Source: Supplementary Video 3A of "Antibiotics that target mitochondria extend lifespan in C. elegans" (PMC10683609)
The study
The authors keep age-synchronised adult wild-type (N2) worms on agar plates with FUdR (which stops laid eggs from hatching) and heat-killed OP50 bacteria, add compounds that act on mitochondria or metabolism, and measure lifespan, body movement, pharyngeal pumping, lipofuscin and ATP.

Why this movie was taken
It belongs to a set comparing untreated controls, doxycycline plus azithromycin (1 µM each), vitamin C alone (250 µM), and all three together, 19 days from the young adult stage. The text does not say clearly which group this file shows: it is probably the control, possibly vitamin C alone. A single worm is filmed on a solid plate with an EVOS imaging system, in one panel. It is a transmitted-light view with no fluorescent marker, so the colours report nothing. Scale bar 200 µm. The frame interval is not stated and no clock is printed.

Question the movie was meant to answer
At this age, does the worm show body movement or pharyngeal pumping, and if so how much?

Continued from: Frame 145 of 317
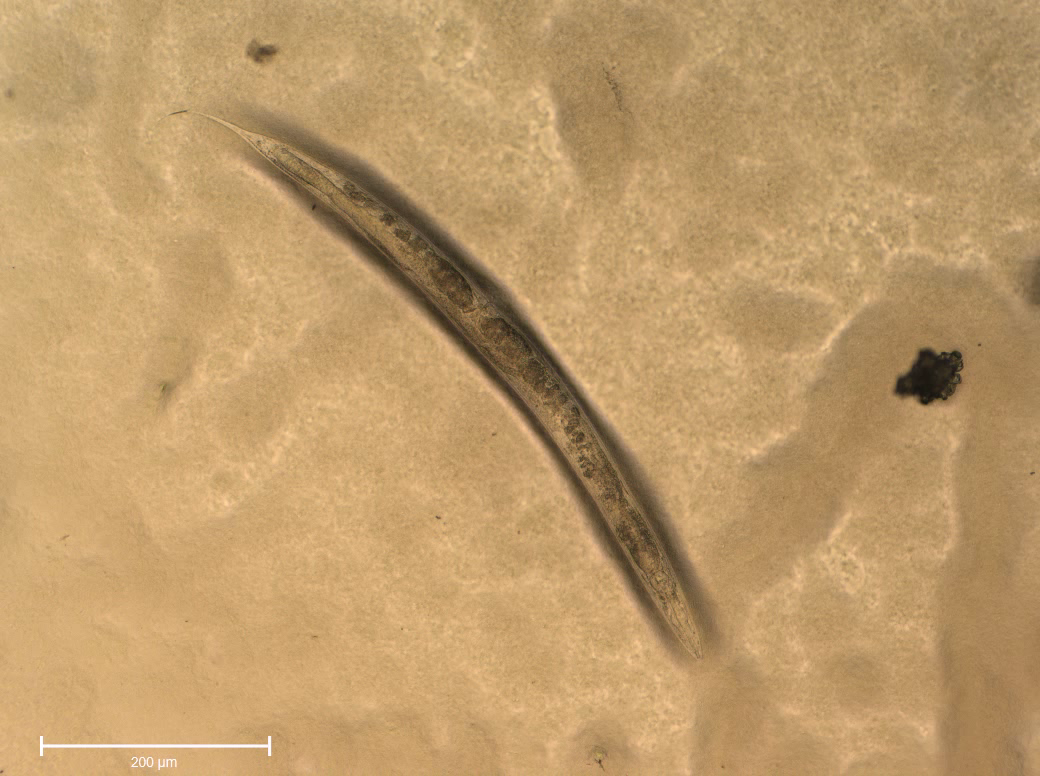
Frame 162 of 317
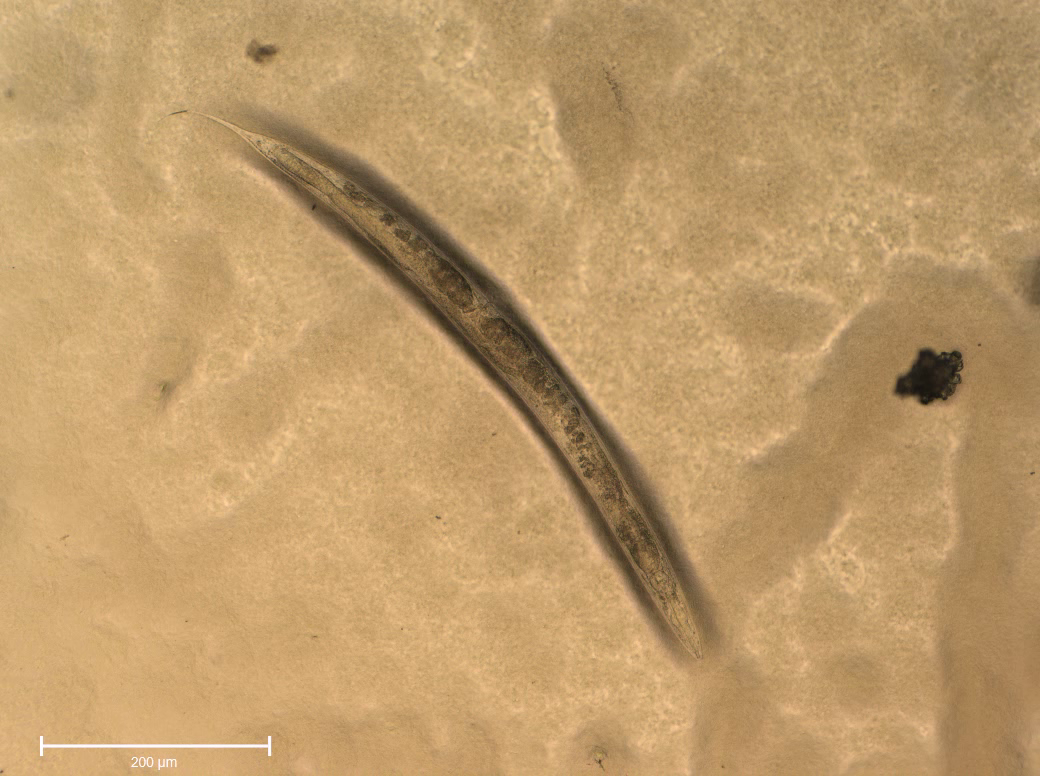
The worm's neuromuscular system stays without visible output past the midpoint of the movie: the trunk keeps its arc, the head and tail do not swing, and the granular masses beside the mid-body gap hold their places. The slight residual variation is as large in the bare agar as in the worm, so it is not weak muscle activity. The stillness lengthens, but rest, paralysis and death all remain compatible with it.

The pharynx stays as quiet as the body wall. The two pumps of this worm, one for travel and one for food, are driven by separate nervous systems, so their joint silence fits a whole-animal state, whether sleep-like quiet, late decline or death, at least as well as a fault in one motor circuit. One unprompted worm also cannot say how its treatment group behaves, since same-age, genetically identical *C. elegans* are known to differ widely in how late they keep moving.

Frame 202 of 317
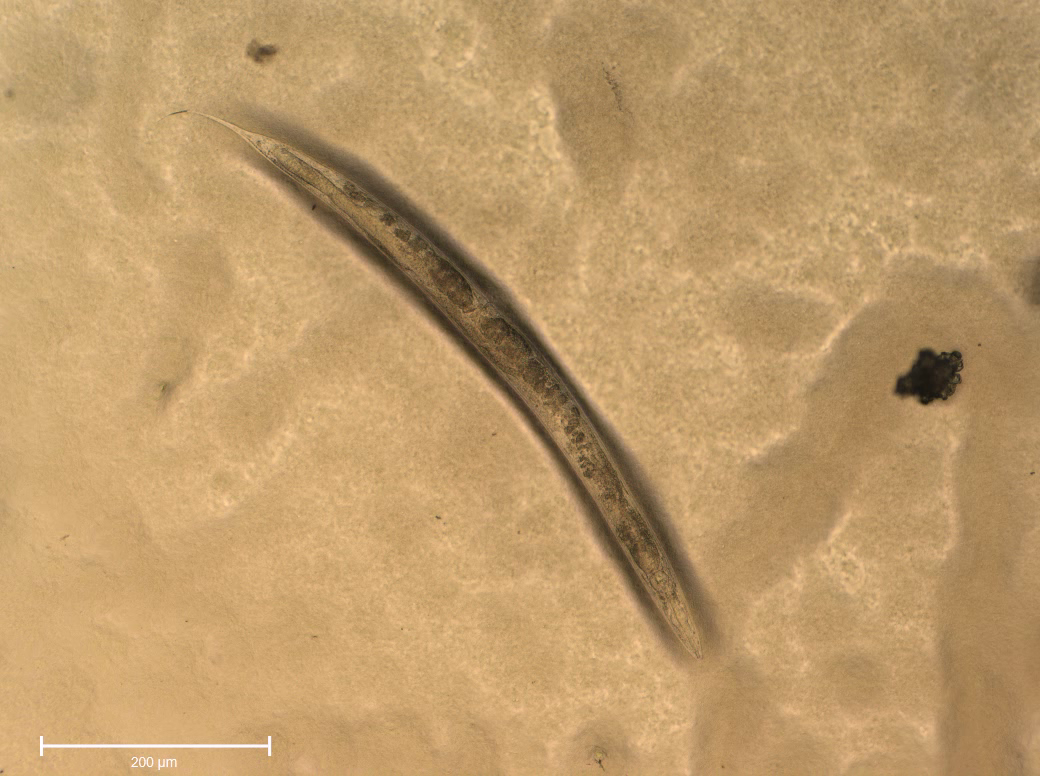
The worm's body-wall muscles give no visible output through these 40 frame steps, the longest stretch compared so far. The arc neither tightens nor opens, the tail whip and head stay put, and the granular masses beside the mid-body gap keep their spacing. The balance of tension between the dorsal and ventral muscles, if any remains, is therefore not visibly changing. No single frame within the stretch shows a twitch that starts and reverses.

The viewing light adds little as a test of responsiveness. In other work, *C. elegans* flees bright blue or ultraviolet light through the receptor LITE-1, but ordinary transmitted light is probably too weak to demand a response. A worm in a quiet, sleep-like state could also lie this still, so paralysis or death is not established. The pharynx makes no pump.

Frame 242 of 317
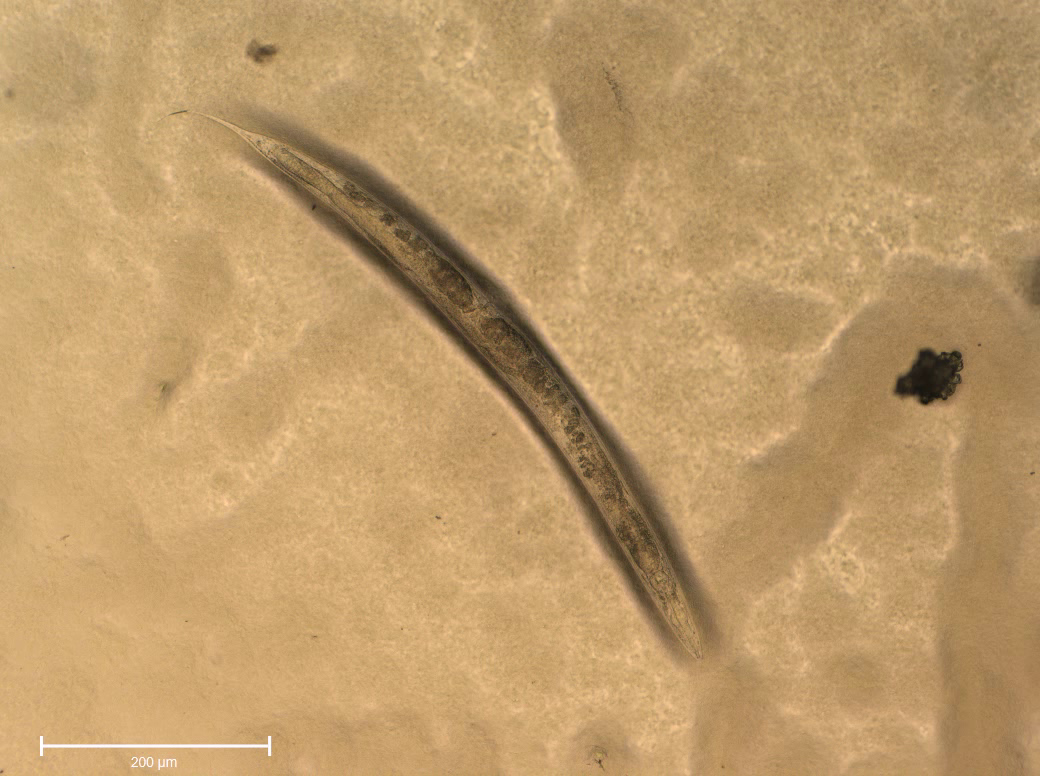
The worm's motor system again gives no visible output over another 40 frame steps: the body-wall muscles leave the arc unchanged, neither end swings, and the masses on either side of the mid-body gap keep their order and spacing. About three quarters of the movie has now passed without a movement, but rest, paralysis and death are still not separated.

If the worm is alive and impaired, both nerve and muscle may be at fault. In other work on ageing *C. elegans*, transmitter release from motor neurons declines from about day 7, while muscle contractility holds up longer and shows deficits only between days 11 and 15 (PMC3895751). At 19 days this worm is past both points, so a silent body wall need not hold usable muscle. Stillness therefore cannot be assigned to nerve or muscle, or read as a measure of muscle ATP, which needs its own assay. The pharynx has still not pumped.

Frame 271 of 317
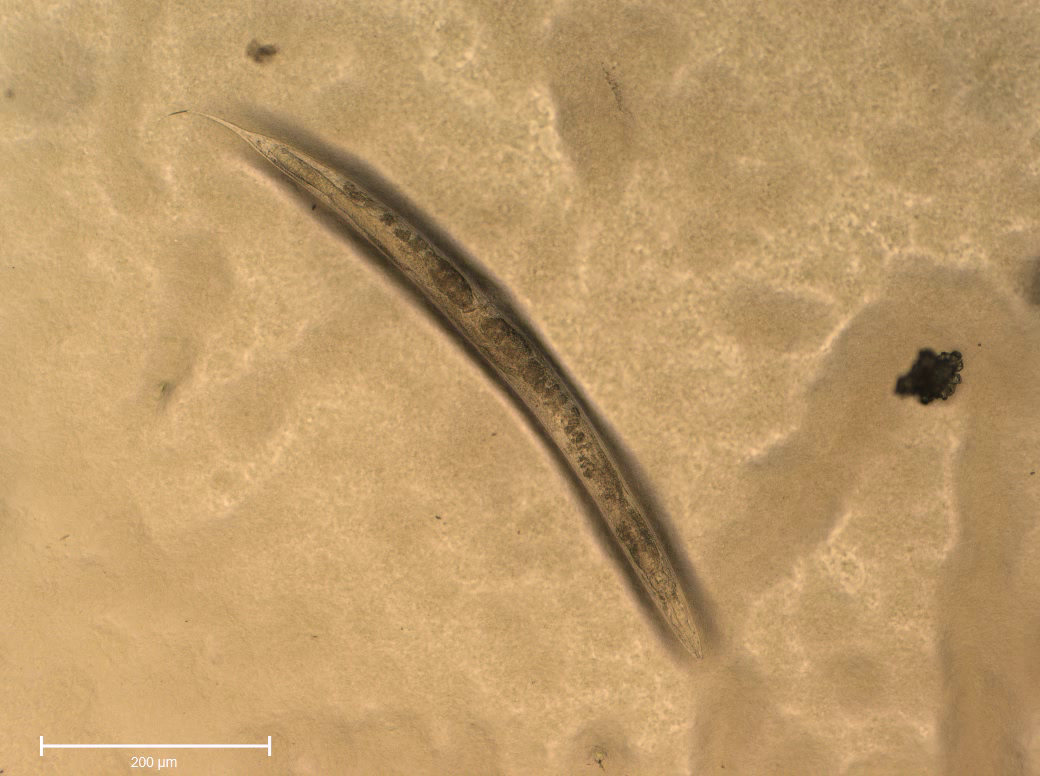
The worm's body-wall muscles again produce no visible bend, head swing or tail flick over these 29 frame steps, and the granular masses on both sides of the mid-body gap keep their order and spacing. With about 85% of the movie past, the stillness is longer, but rest, paralysis and death remain unseparated.

The fixed contents also bear on one possible cause of decline. In *C. elegans*, retained eggs can hatch inside the mother, and the larvae then move and feed on her tissues. No coiled or wriggling larva is visible here, so internal hatching is an unlikely reason for this worm's immobility. That fits the FUdR treatment, which blocks embryonic development, and leaves age-related neuromuscular decline, a quiet state or death from another cause as the more probable explanations. The pharynx makes no pump.

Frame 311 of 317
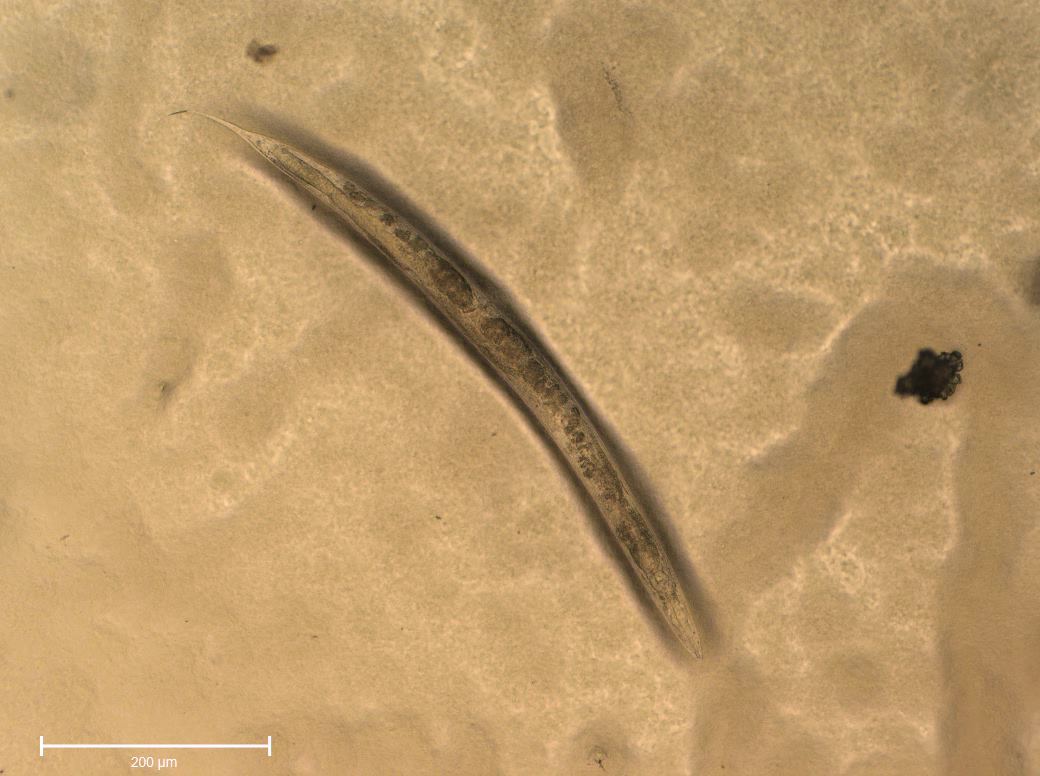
The worm's body-wall muscles remain without visible output through these 40 frame steps, almost to the end of the movie: the arc, the tail whip, the head and the granular masses beside the mid-body gap all keep their places.

For the question asked, this worm has so far shown no detectable spontaneous body movement and no pharyngeal pump: its terminal bulb has not shifted by as much as half a micrometre in any frame, far less than a grinder stroke should need. The stillness fits advanced loss of neuromuscular function at 19 days of adulthood, but a quiet state or recent death would look the same, and without a frame interval the whole span could be only seconds. A gentle touch could reveal whether the motor circuit and muscles still respond, and a longer, timed view of the pharynx could catch rare pumps. Without these, and with the treatment group uncertain, the immobility cannot be traced to mitochondrial energy failure or credited to any compound.

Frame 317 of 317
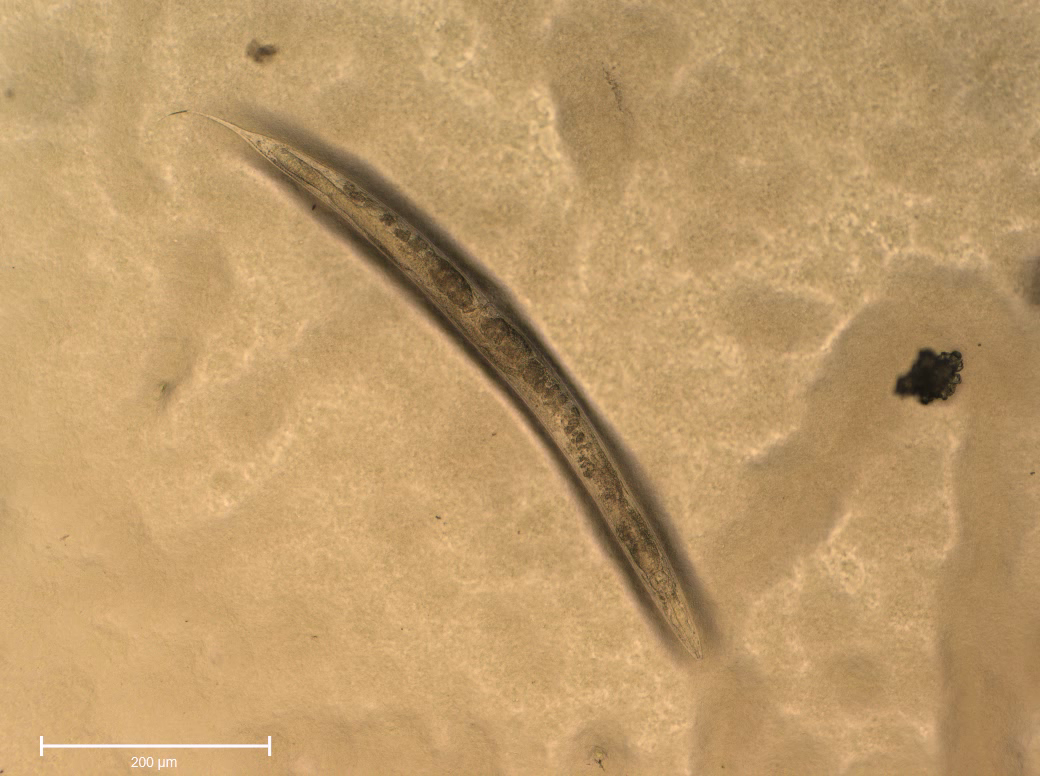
The worm ends the movie as it began, with its body-wall muscles giving no visible output: across these last six consecutive frame steps the arc, the tail whip, the head and the granular masses beside the mid-body gap stay fixed. With every frame here in view, even a twitch lasting a single frame would probably have shown if it moved the body noticeably.

The worm therefore shows no detectable spontaneous body movement and no pharyngeal pump, although the whole movie may cover only seconds, within the length of an old worm's pause. Because the pharynx of old wild-type worms is reported to be almost inactive after day 14 (PMC5356515), its silence does not itself mean death. Age-related loss of motor-neuron transmission or muscle function is a plausible cause, but the movie does not separate that from a quiet state or recent death.

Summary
A *C. elegans* worm crawls when motor neurons excite dorsal and ventral body-wall muscles in alternation, sending bends along a pressurised body. It feeds with a separate muscular pump, the pharynx, which has its own nervous system. Both systems need ATP and working neuromuscular signalling, and both are known to decline with age.

In this movie, neither system gave a visible output. From frame 1 to frame 317 the worm kept one shallow arc. Its whip-like tail and its head stayed in place, and the granular masses on either side of the mid-body gap kept their order and spacing. The pharynx, visible from the mouth to the rounded terminal bulb, did not contract. The worm showed no shortening, expulsion of eggs or internal larvae, and its outline stayed intact. The frame interval is unknown, so these frames cannot be converted into seconds. Rest, a quiet state, paralysis and recent death would all look the same.

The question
The movie answers the question for its own duration. For body movement, this worm showed none that could be detected in any of the 317 frames: no part of it changed more than the bare agar, and no twitch came and went. Because the duration is unknown, the result is not a movement rate.

For pharyngeal pumping, the worm showed no pump. The terminal bulb, where the grinder sits, did not move by as much as half a micrometre in any frame. Smaller contractions could be hidden by image compression, and rare pumps could fall outside the movie. In other work, wild-type pumping falls to about 10 per minute by day 12 and almost nothing after day 14 (PMC5356515), so a silent pharynx at 19 days does not itself show death. One untouched worm from an uncertain treatment group cannot show a drug effect.

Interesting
First, the worm is only about 0.7 mm long, whereas well-fed adults usually exceed 1 mm. Age-related shrinkage is a weak explanation, because worms that still crawl in other movies of this study measure 0.65 to 0.7 mm against the same kind of bar. The whole set may be small, or the bar miscalibrated. Measuring the same worms from young adulthood, with a calibrated scale, would test this.

Second, the dark masses are largest beside the mid-body gap, lie on the same side as the probable vulval slit, and shrink away from it in both directions, while a paler gut runs past them. This fits swollen, unfertilised oocytes in a two-armed uterus, which form in all aged wild-type hermaphrodites (PMC5998035). Confidence is moderate to high for the reproductive tract and lower for the exact contents. DNA staining with high-magnification imaging would identify them.

Third, the body wall and the pharynx are silent together, although separate nervous systems drive them, and the tissues still look intact. That fits a whole-animal state, such as late decline, sleep-like quiet or recent death, at least as well as one failed circuit; confidence is low. Gentle touch would test responsiveness. If there were none, direct muscle stimulation with levamisole or optogenetics could separate failed neural signalling from failed muscle. Other work suggests both may be weak by this age (PMC3895751).

